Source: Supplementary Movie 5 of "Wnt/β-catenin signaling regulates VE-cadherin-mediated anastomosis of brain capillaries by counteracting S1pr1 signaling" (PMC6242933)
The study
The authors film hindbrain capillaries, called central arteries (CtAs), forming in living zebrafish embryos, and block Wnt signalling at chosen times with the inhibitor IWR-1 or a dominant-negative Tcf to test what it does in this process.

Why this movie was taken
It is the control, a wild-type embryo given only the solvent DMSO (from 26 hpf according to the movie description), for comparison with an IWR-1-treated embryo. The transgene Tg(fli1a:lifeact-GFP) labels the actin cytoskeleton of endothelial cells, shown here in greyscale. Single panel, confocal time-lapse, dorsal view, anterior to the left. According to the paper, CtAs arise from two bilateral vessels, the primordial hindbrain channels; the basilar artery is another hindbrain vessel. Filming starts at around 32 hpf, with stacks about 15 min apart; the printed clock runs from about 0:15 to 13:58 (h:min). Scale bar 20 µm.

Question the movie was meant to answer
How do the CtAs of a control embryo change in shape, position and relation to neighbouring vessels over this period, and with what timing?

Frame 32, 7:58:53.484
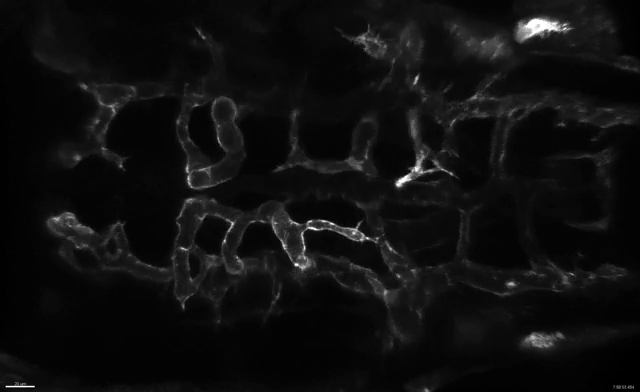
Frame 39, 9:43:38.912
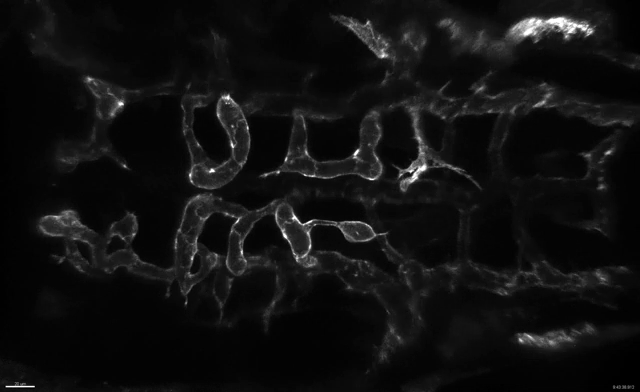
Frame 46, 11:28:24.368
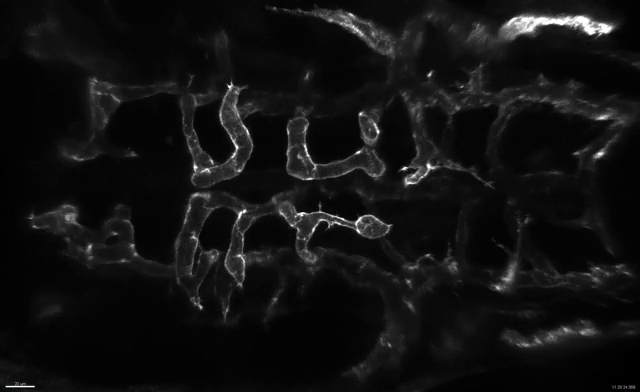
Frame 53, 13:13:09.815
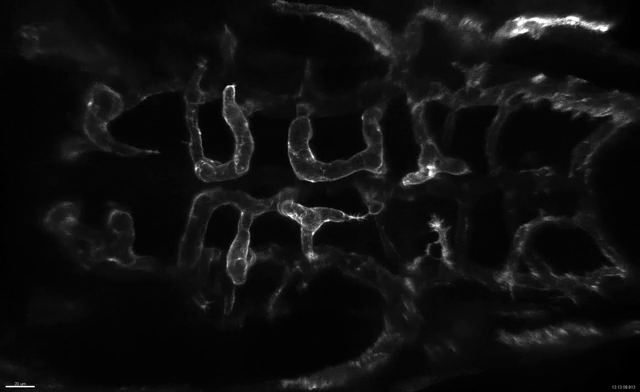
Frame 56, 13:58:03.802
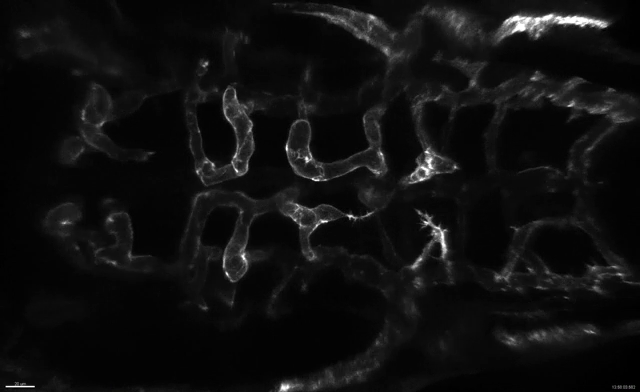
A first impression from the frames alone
One lumen pocket repeatedly collapses and refills, then disappears over an established contact. Seen: the arm is hollow in frame 32, collapsed in frame 34, ballooned distally in frames 35-43, reduced to bright actin spots in frame 45, round again in frame 46, and only a small ring by frame 53 that is gone by frame 54. The tip keeps reaching the oblique link. Known: lumens in joining or regressing vessels can collapse under intermittent flow. Inference: an unstable neck lets fluid in and out, or actomyosin squeezes the pocket. The strong actin spots at collapse fit contraction but also fit simple crowding of cortex. With 15-min sampling, faster cycles may be missed.

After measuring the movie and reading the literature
One new capillary's hollow tip empties and refills
In one branch of one control zebrafish embryo, the hollow end of a growing brain capillary flattened three times and refilled each time, then shrank against a neighbouring vessel and left a thin thread behind, a kind of hollow-space instability already filmed in other zebrafish vessels.

The cause cannot be tested here: the movie shows only actin, flattened from a stack every 15 minutes. The event can be tested, and in 1 arm of 1 embryo it is real.

Hindbrain central arteries sprout from side veins, meet a neighbour or the basilar artery, and hollow out. The paper times this as one step, under two hours from contact in controls, and draws it one-way. The posterior arm of the branched sprout departs from that. Its end swells, is flat at frame 34, carries a large oval pocket from 35 to 44, is flat at 45, round at 46, flat at 47 and round at 48. No closed cavity is found at any of four thresholds in 34, 45 or 47, while one is found at some threshold in every frame 35-44, in 46 and in 48. Interior area falls from 510 to 39 pixels and back to 331 over frames 44-46. The 34 event is the weakest of the three, and the claim that the arm was hollow at 32 is not secure.

The change is local. Two U-shaped loops and a bulb in the same embryo stay open at the same moments, and no frames repeat. Movement in depth is unlikely, because the actin outline stays put, but cannot be excluded.

The end is subtler than described. From 49 the ring sits against the oblique link, shrinks, and becomes a curved edge on a widening dome, while a spiky thread still reaches the trunk at 56. Sealing off and draining into the link both remain possible.

The best reading is an unstable lumen behind a neck that opens and closes, about 60%. Contraction of the cell cortex is the main rival. Bright spots at 45 suit it, but actin does not rise consistently at collapse: the fixed-box total is as high in the refilled frame 46 as in the flat frame 47.

It did not repeat in 0 of 4 independent movies. Movie 11 has a similar blind pocket that stays filled and becomes an open tube; Movies 7 and 10 are weak tests.

The paper text searched, Fig. 2 and Supplementary Fig. 4 do not report it. Lenard and colleagues do report the kind: in gut veins a compartment deflates, inflates again and collapses, leaving a last bridge, and they say unsteady lumens also occur during vessel joining. What is left as new is one example in the hindbrain, with its cause open.

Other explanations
1) Active actomyosin squeezing, about 20%. For: saturated spots at 45 (60-61 pixels). Against: no consistent actin rise at collapse (84.9 at 45, saturated; 107.7 at 47, but also 105.7 at the refilled 46); crowding of the same cortex looks alike. No myosin signal. It could act together with an unstable neck.
2) Cell body, nucleus or dividing cell rather than a lumen, about 8%. For: round bulb with bright cortex at 46 and 48. Against: flattens and returns within single 15-min intervals; no daughter cells seen.
3) Pocket moving in depth or out of the stack, about 7%. Against: outline stays in place and bright at 45 and 47; not excluded without the z-stack.
4) Other or mixed, about 5%.
Separate question, the final loss only: drainage into, or joining with, the oblique link or basilar artery, about 30%, against closing off and resorption. For: ring abuts the link from 49, and the link's upper part widens to a dome at 50-56. Against: overlap in a projection is not a shared lumen.

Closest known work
Nearest: PMC4401649 (Lenard 2015, opened at passages). In zebrafish subintestinal vein pruning a luminal compartment deflates, inflates again and collapses before the last bridge resolves; compartments separate and reconnect many times, filmed at 15 min and 30 s. Its Discussion says unsteady lumens also occur in anastomosis. Same: repeated deflation and refilling, loss to a thin last link. Differs: vessel bed, stage (about 64-80 hpf), membrane marker, a branch between two vessels. Left as new: only the place and stage, a hindbrain sprout arm, in 1 arm.
PMC3795766 (Kochhan 2013, opened at passages): lumen collapse in a cranial artery branch at 40 hpf before detachment; no refill in the passages read.
PMC11564304 (Yin 2024, opened at passages): immature junctional rings collapse with myosin enrichment before stable luminal pockets in the DLAV; rings, not a balloon.
PMC11841990 (2025, opened): no match for collapse or inflation terms.
PMC3419171 and PMC7603353: abstracts only.

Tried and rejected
Focus or depth loss: unlikely, not fully excluded. Duplicated frames: none. Distance-transform pocket size: broke when the outline was open. Column span: lost 35, 40, 53-56 and undercounted 48-49. Enclosed cavity: supports the three collapses but misses 32 and 52 and varies with threshold. Trunk area, U-loop radius and phase-correlation drift: too noisy, not used. Actin rise at collapse: not consistent. Repeats: Movies 9 and 10 in every frame and Movie 7 from 13 to 48, Movie 11 arm from 17 to 32: none found, judged by eye at modest size, so small events could be missed. Not runnable: plasma dye, z-stack, junction, myosin, faster imaging.

